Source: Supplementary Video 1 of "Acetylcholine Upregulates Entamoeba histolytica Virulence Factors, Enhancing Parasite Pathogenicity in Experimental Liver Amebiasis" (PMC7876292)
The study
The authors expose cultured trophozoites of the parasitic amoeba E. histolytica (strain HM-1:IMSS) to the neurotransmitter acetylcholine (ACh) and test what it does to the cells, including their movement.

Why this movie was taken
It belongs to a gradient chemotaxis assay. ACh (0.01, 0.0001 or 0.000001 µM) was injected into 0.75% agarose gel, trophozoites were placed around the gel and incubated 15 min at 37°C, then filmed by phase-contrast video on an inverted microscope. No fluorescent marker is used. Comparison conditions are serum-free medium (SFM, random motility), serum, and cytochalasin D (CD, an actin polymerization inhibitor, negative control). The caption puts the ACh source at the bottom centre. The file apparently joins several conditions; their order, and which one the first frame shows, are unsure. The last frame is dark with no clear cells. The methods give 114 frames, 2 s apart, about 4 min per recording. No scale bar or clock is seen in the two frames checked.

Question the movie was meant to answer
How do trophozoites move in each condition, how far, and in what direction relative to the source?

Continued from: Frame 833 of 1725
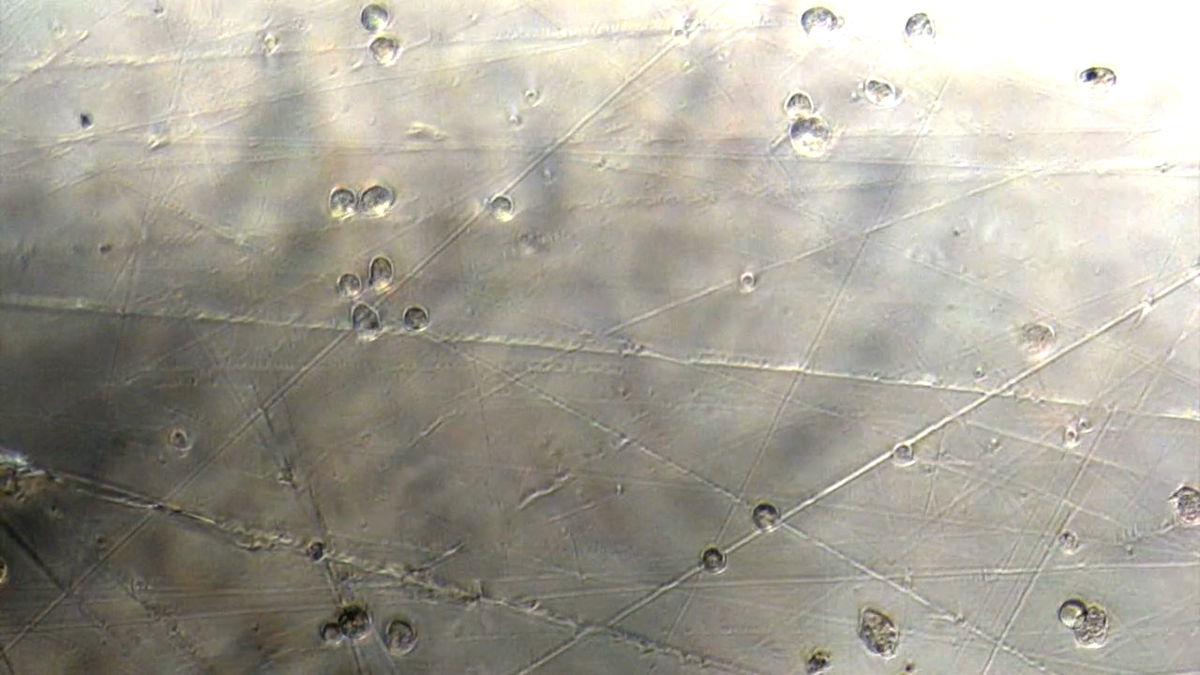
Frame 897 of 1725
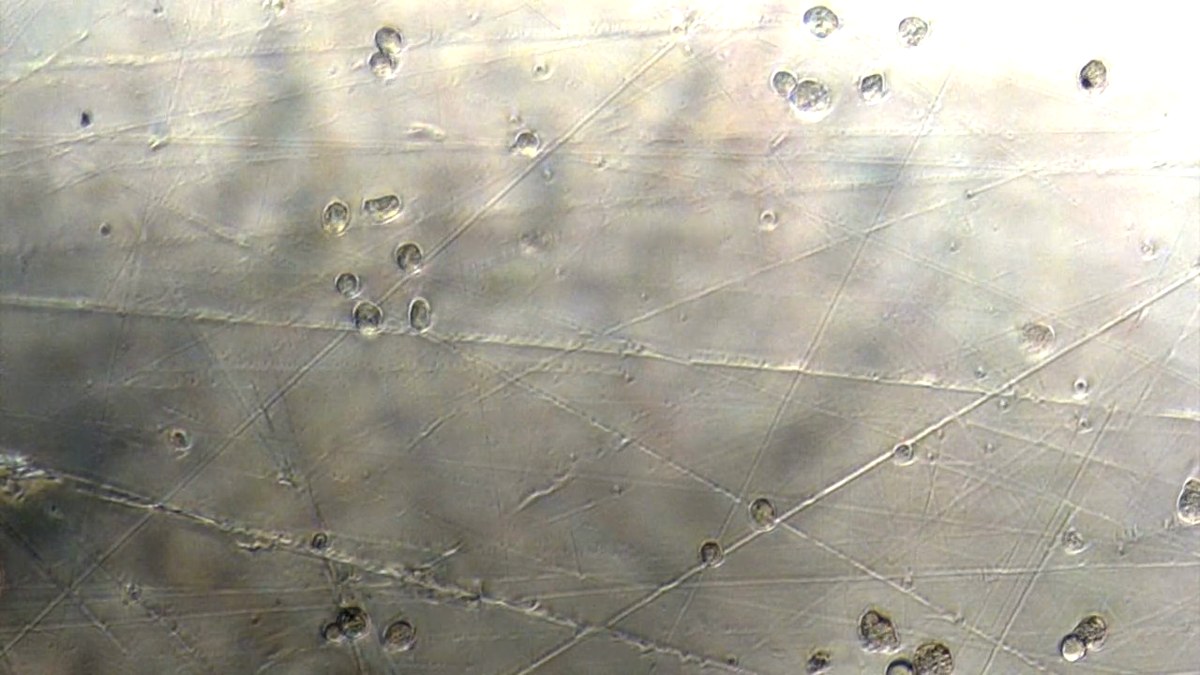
Cytochalasin-treated trophozoites continue to drift and turn at contacts, but the left joined pair finally separates. Its partners gradually open a gap while the right one elongates, rounds, stands upright and ends as a sideways bean. Reversals this large in a cell that barely travels fit residual myosin squeezing a cortex that cannot consolidate a front, although tumbling would also alter its outline. Just below, a neighbour moves sideways by about a diameter and another becomes oval.

The lone cell beside these clusters and the small mid-field cell again shift steadily, almost equally, away from the stated source, which supports flow. The large granular cell instead moves that way in one early step, then stops, probably by brief release and re-anchoring. A pair at the upper left shifts slightly toward the source, and a pair nearer the source pivots, so contacts and local adhesion still modify drift. A granular cell entering with a pale companion from the source side shows no clear front.

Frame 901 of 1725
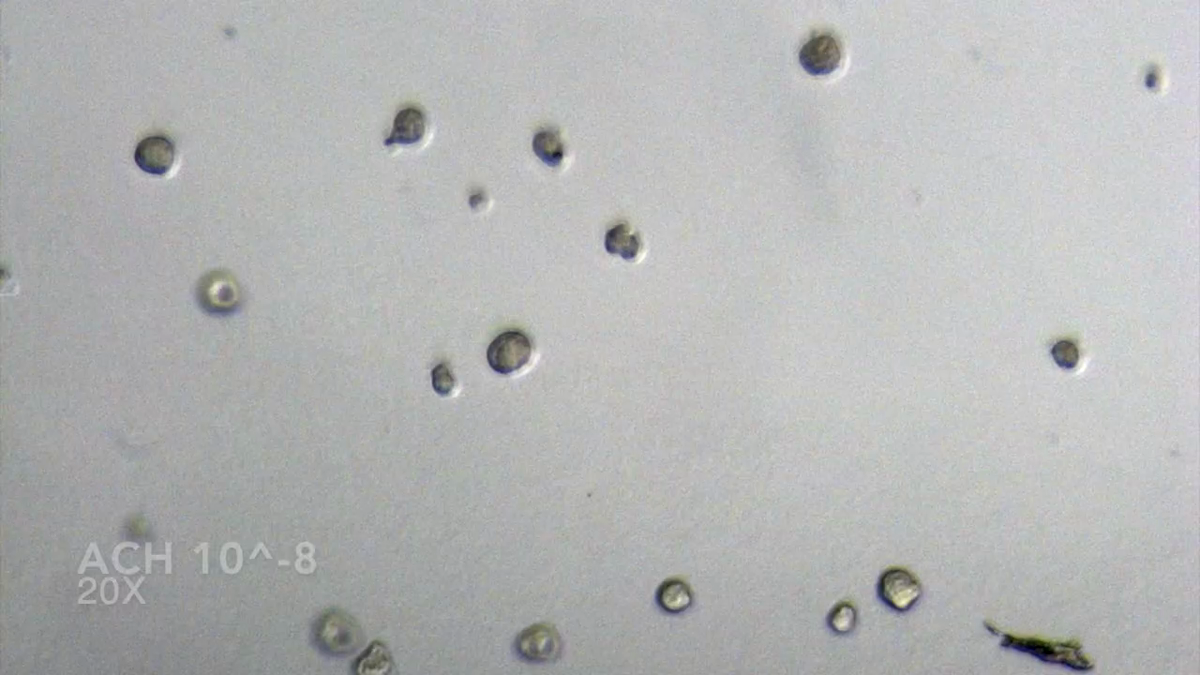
The recording changes to a new field of trophozoites facing acetylcholine, labelled 10^-8. If that is molar, it equals 0.01 µM, the highest dose listed. No cell can be followed across the switch, so this frame is a starting point, not a response.

Most of these trophozoites are rounded, without a dominant front, even though the methods give them 15 minutes beside the gel before filming. A few look polarized or lobed: one upper cell has a narrow, pointed extension directed sideways and slightly toward the stated source, and another is notched into two lobes. The extension could be a uroid, a retraction fibre or a new pseudopod; only its later movement can tell. Several cells lie nearer the source, but their starting positions are unknown, so this is not accumulation. Some are out of focus, probably floating or weakly attached, and could drift.

If ACh guides them, probably through a surface receptor acting on actin and myosin, fronts should form repeatedly toward the source.

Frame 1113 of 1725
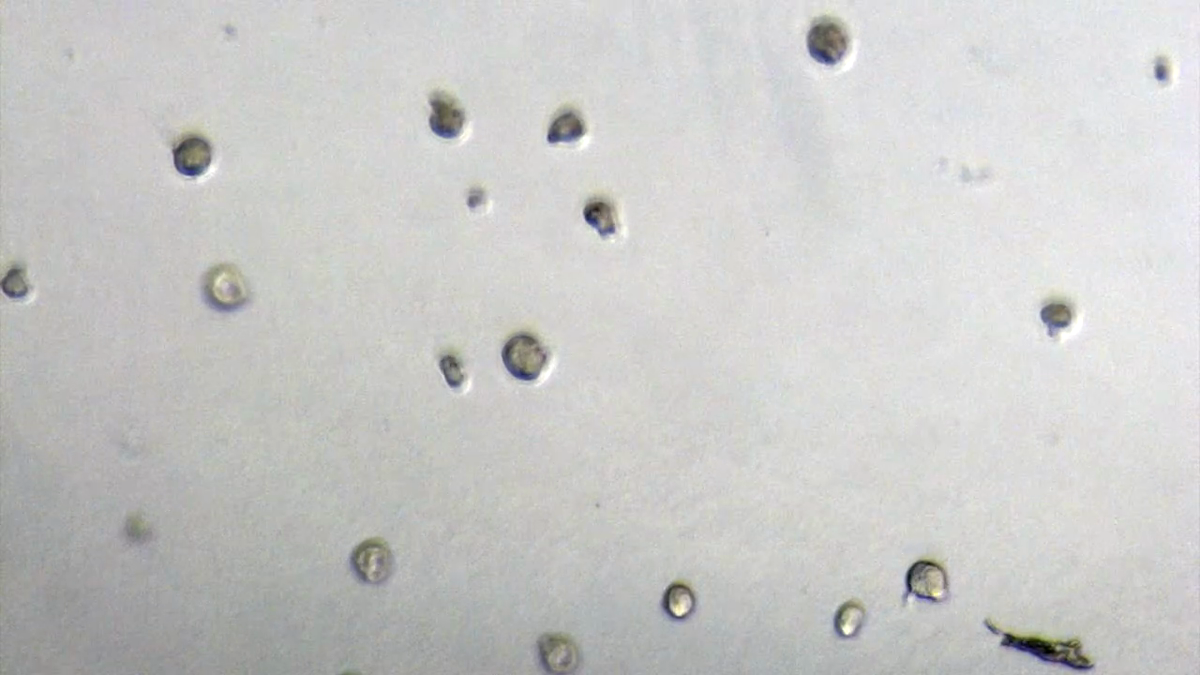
In the ACh field, the trophozoites are actively motile but show no common heading toward the stated source. Their fronts form and collapse repeatedly, so most advance only about one diameter or less. Of fourteen cells followed, seven end about a quarter of a diameter or more farther from the source side and only one that much nearer. One upper cell loses its pointed extension and its body shifts sideways on the opposite side, so that extension was probably a rear. Its neighbour instead extends a thin projection away from the source, then elongates, as if endoplasm filled a pseudopod, before shortening again. The lone cell on the far side gains almost a diameter away from the source and ends with a source-facing knob, probably a uroid.

Travel comes in bursts: a cell near the source stays put, then moves about two diameters away, and a round upper cell shifts sideways only at the end. One edge cell slips out on the source side. A tiny body and debris stay fixed, so flow explains little here. Acetylcholine may stimulate actomyosin without steering it, but many cells in the serum-free and positive-control fields were active too.

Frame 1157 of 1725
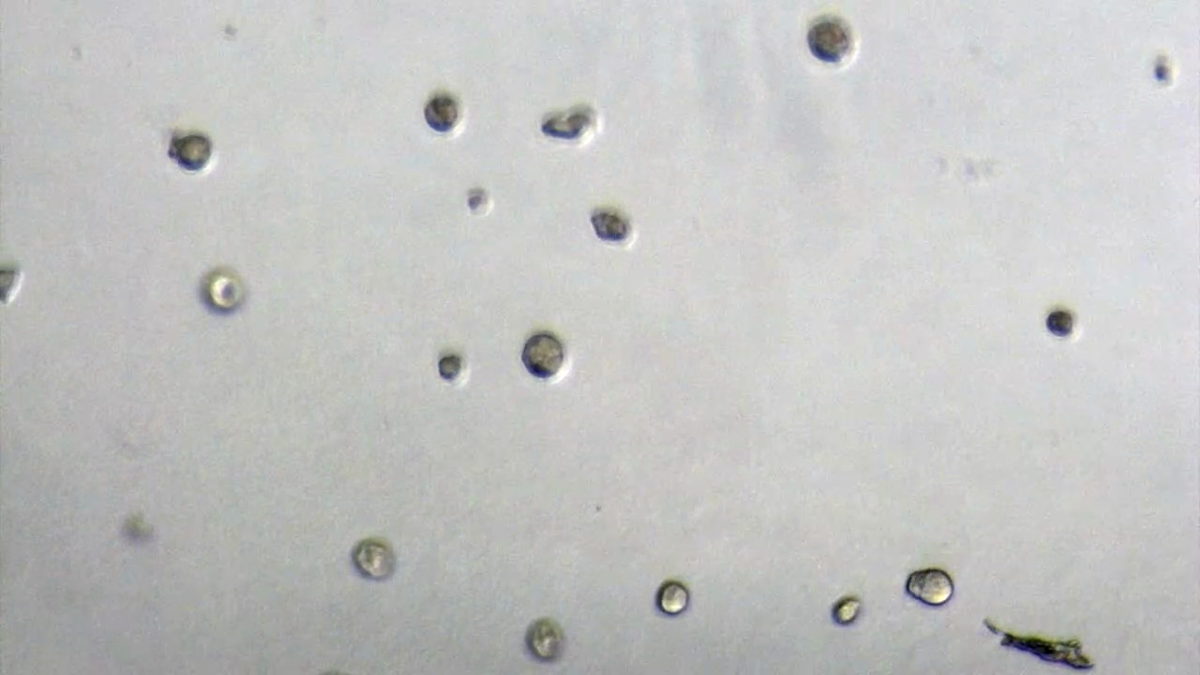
In the ACh field, the trophozoites keep spending their contractile activity on reshaping, and their short steps still share no heading. The lobed cell below the upper pair steps about half a diameter toward the stated source early on, near its source-facing knob. It then throws out several small lobes away from the source, stretches and turns sideways, so no front is kept. Its upper neighbour stretches sideways in both directions with little net travel, as if two fronts pulled against each other.

The large round cell slides sideways by nearly half a diameter without an obvious pseudopod, while a tiny body nearby stays put; a thin front hidden beneath it is possible. One cell nearest the source moves away late, by roughly half a diameter. Another near the debris widens, rounds up and is left with a clear side bulge, probably a bleb.

The far-side cell absorbs its source-facing knob and rounds up, shifting slightly that way, so my uroid reading is less secure.

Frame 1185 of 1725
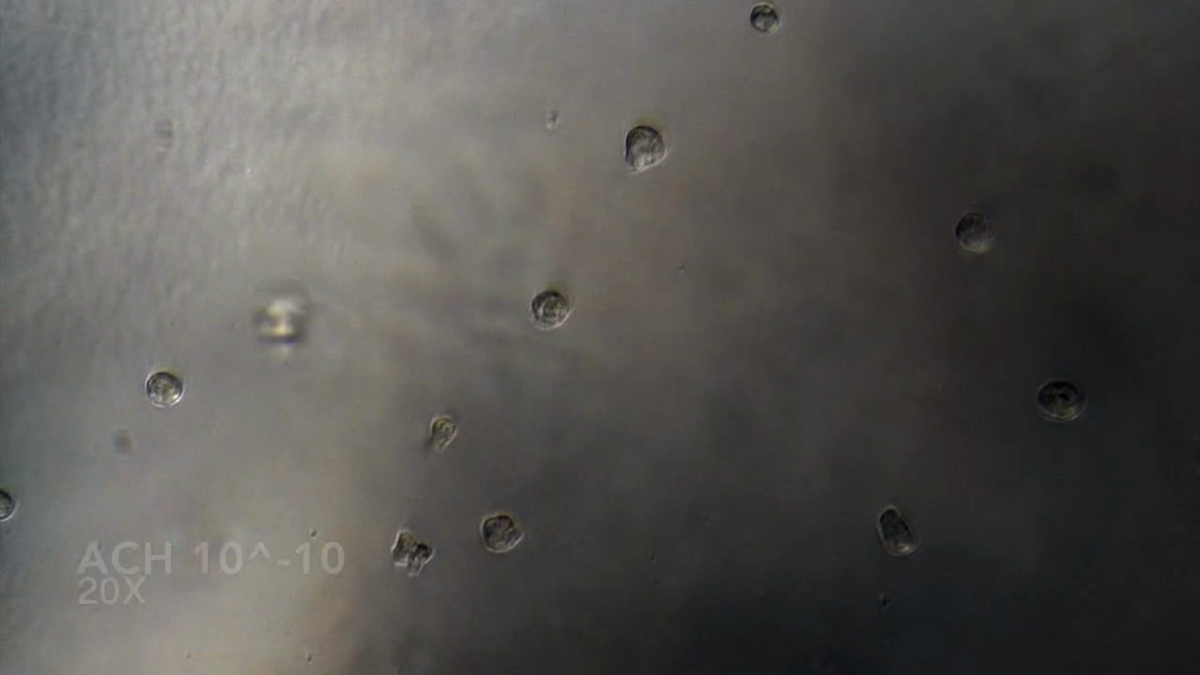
The trophozoites of the first ACh dose stay contractile to the end, still without a shared heading. The cell near the debris throws a rounded lobe toward the stated source, withdraws it quickly, then bulges on the opposite side, probably successive blebs that never become a lasting front. A lone round cell farther away draws out into a spindle and moves about half a diameter away from the source, tapering behind like a uroid.

The field then changes to ACh 10^-10, probably molar and so 0.0001 µM, the middle dose. One angular cell elongates and advances almost a diameter toward the source, its broader end leading, while most neighbours hold position and a small one stretches in place. Defocused bodies, probably floating, sweep rapidly toward the source, revealing flow above the attached cells. The shape change favours crawling by that one cell, but flow could assist it, and a single early step does not establish attraction.

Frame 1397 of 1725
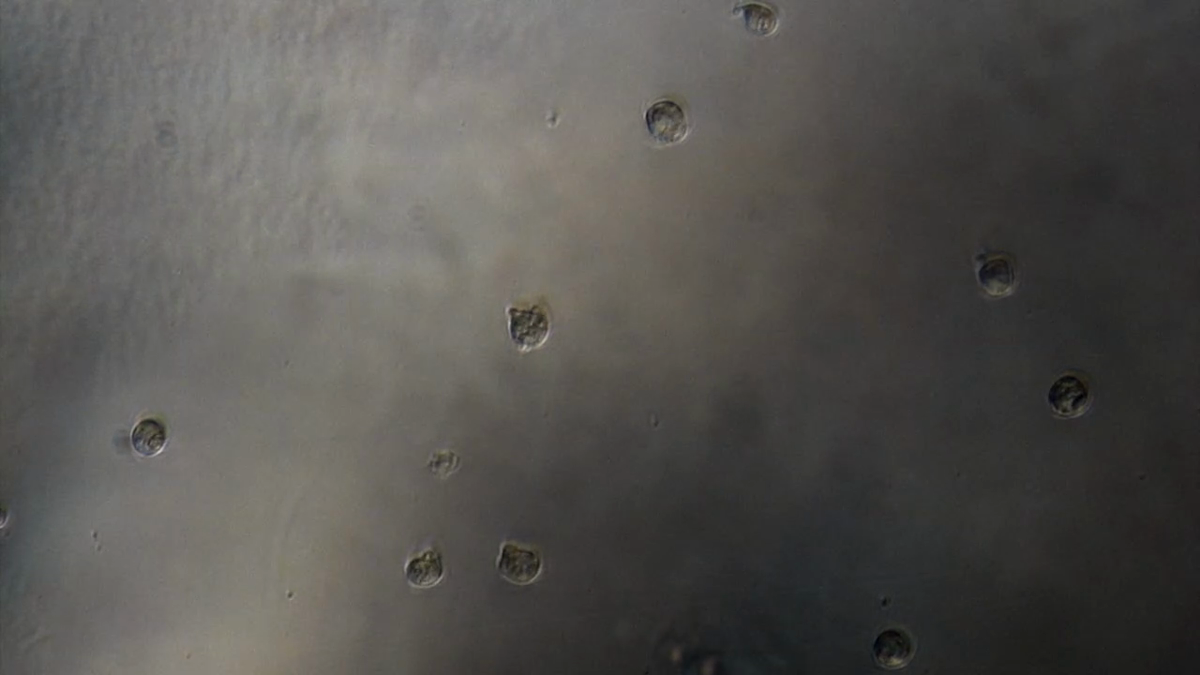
At this lower ACh dose, the trophozoites show the first shift toward the stated source side in the ACh fields: of ten attached cells followed, seven end closer to that side, two stay and one upper cell moves away, so the whole field is not simply shifting. The cell near the source side that began elongated, probably the one that took the early step, rounds up yet keeps going almost straight for about three diameters. The left round cell shifts more than one diameter, and a cell on the opposite side moves about one diameter, mainly late. Two lobed cells nearer the source elongate and turn before taking shorter steps that way.

The central cell and that lobed pair end with small projections facing away from the source, probably retracting rears, which suits actomyosin crawling. However, the paths run nearly parallel rather than converging. Cells on both flanks move straight across instead of turning inward, so none comes more than about one diameter nearer to a source at the bottom centre itself. The farthest traveller also shows no persistent front. The earlier source-directed flow could therefore carry or bias loosely attached cells; attraction is possible but not established.

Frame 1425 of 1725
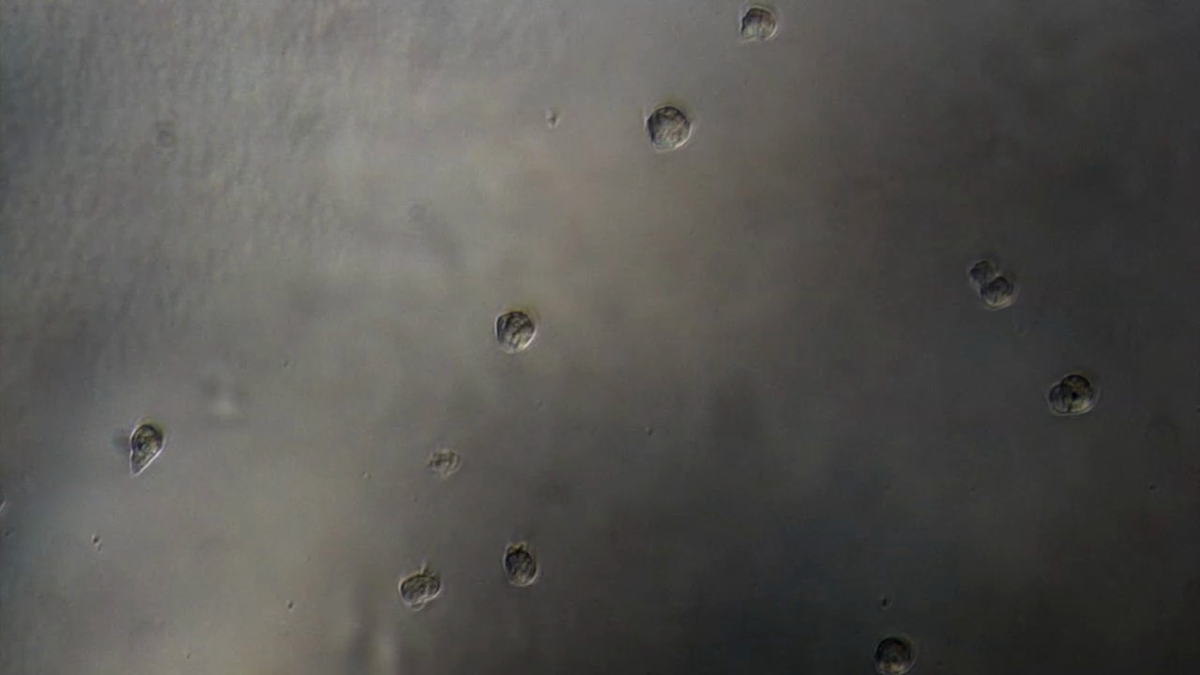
The trophozoites at this lower ACh dose are now mostly redistributing cytoplasm rather than travelling, and their new lobes point different ways. One cell on the right gradually fills a small knob on the side away from the stated source until it is a broad, granular lobe, while its main body shrinks to leave a waist. Pressure-driven flow of endoplasm into a pseudopod fits best, though a second, overlapping cell is possible. Its neighbour swells a sideways lobe, and the far-left cell draws out a clear point toward the source, so far with little advance.

Only one lobed cell near the source takes a clear step that way, about half a diameter, keeping a thin spike behind that is probably a retraction fibre. The central cell absorbs its projection and rounds up. The growing knob shows that source-opposed projections are not always rears, as I had assumed.

A defocused, probably floating body still drifts toward the source while most attached cells barely shift, so flow persists but adhesion resists it. Attraction remains unproven.

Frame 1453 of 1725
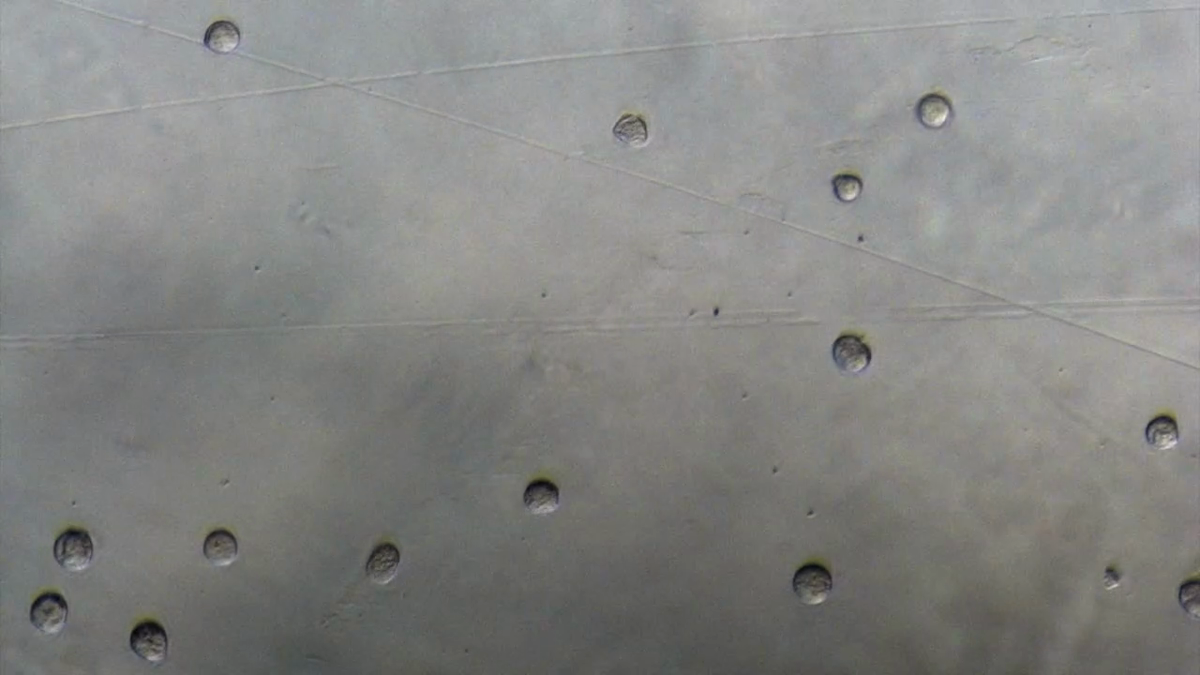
The recording crossfades to a new, unlabelled field, probably the remaining and lowest ACh dose (0.000001 µM). These trophozoites are mostly round and smooth, so few show a dominant front or uroid, unlike the lobed cells they replace. Rounding could mean weak adhesion or a pause between fronts, and it cannot be credited to the dose because no cell is followed across the switch.

Several cells nevertheless travel. A slightly oval cell moves steadily about one and a half diameters toward the stated source, while the round cell on the upper right goes just over one diameter sideways and slightly away. The small cell beside it steps briefly away, then returns toward the source. A cell below them shifts about half a diameter sideways in the opposite direction, and the lower left group stays in place against fixed scratches.

Such divergent paths do not fit one uniform flow, so some crawling is likely, perhaps on fronts hidden beneath the body. They also show no shared attraction yet.

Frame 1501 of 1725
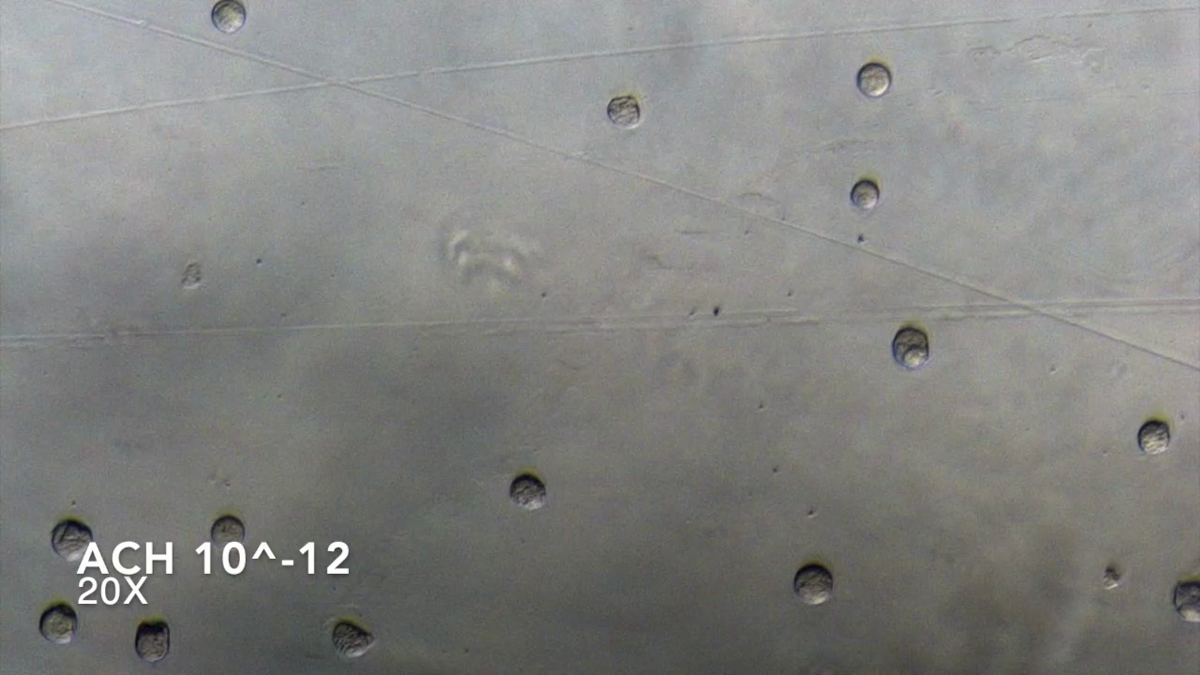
At the lowest ACh dose, now confirmed by the label 10^-12 (if molar, 0.000001 µM), several trophozoites crawl persistently, but each keeps its own heading. The clearest traveller, the oval cell at the lower left, continues about two diameters toward the stated source, then turns sideways and ends with a point on its trailing side, probably a uroid. Meanwhile defocused floating bodies sweep rapidly away from the source, and a small granular body drifts that way before slowing. The cell's advance therefore runs against the visible flow and is most likely its own traction, although flow close to the surface could differ from flow above it.

The upper-right cell and the one below it each move more than a diameter sideways in opposite directions, extending their earlier courses, the second gaining a rounded source-facing lobe or inclusion. Short shifts away by several other cells could be drift. A large cell near the source stays put. Nearly round outlines therefore do not mean inactivity, since fronts may lie beneath the body. One source-directed cell that then turns is weak evidence for attraction.

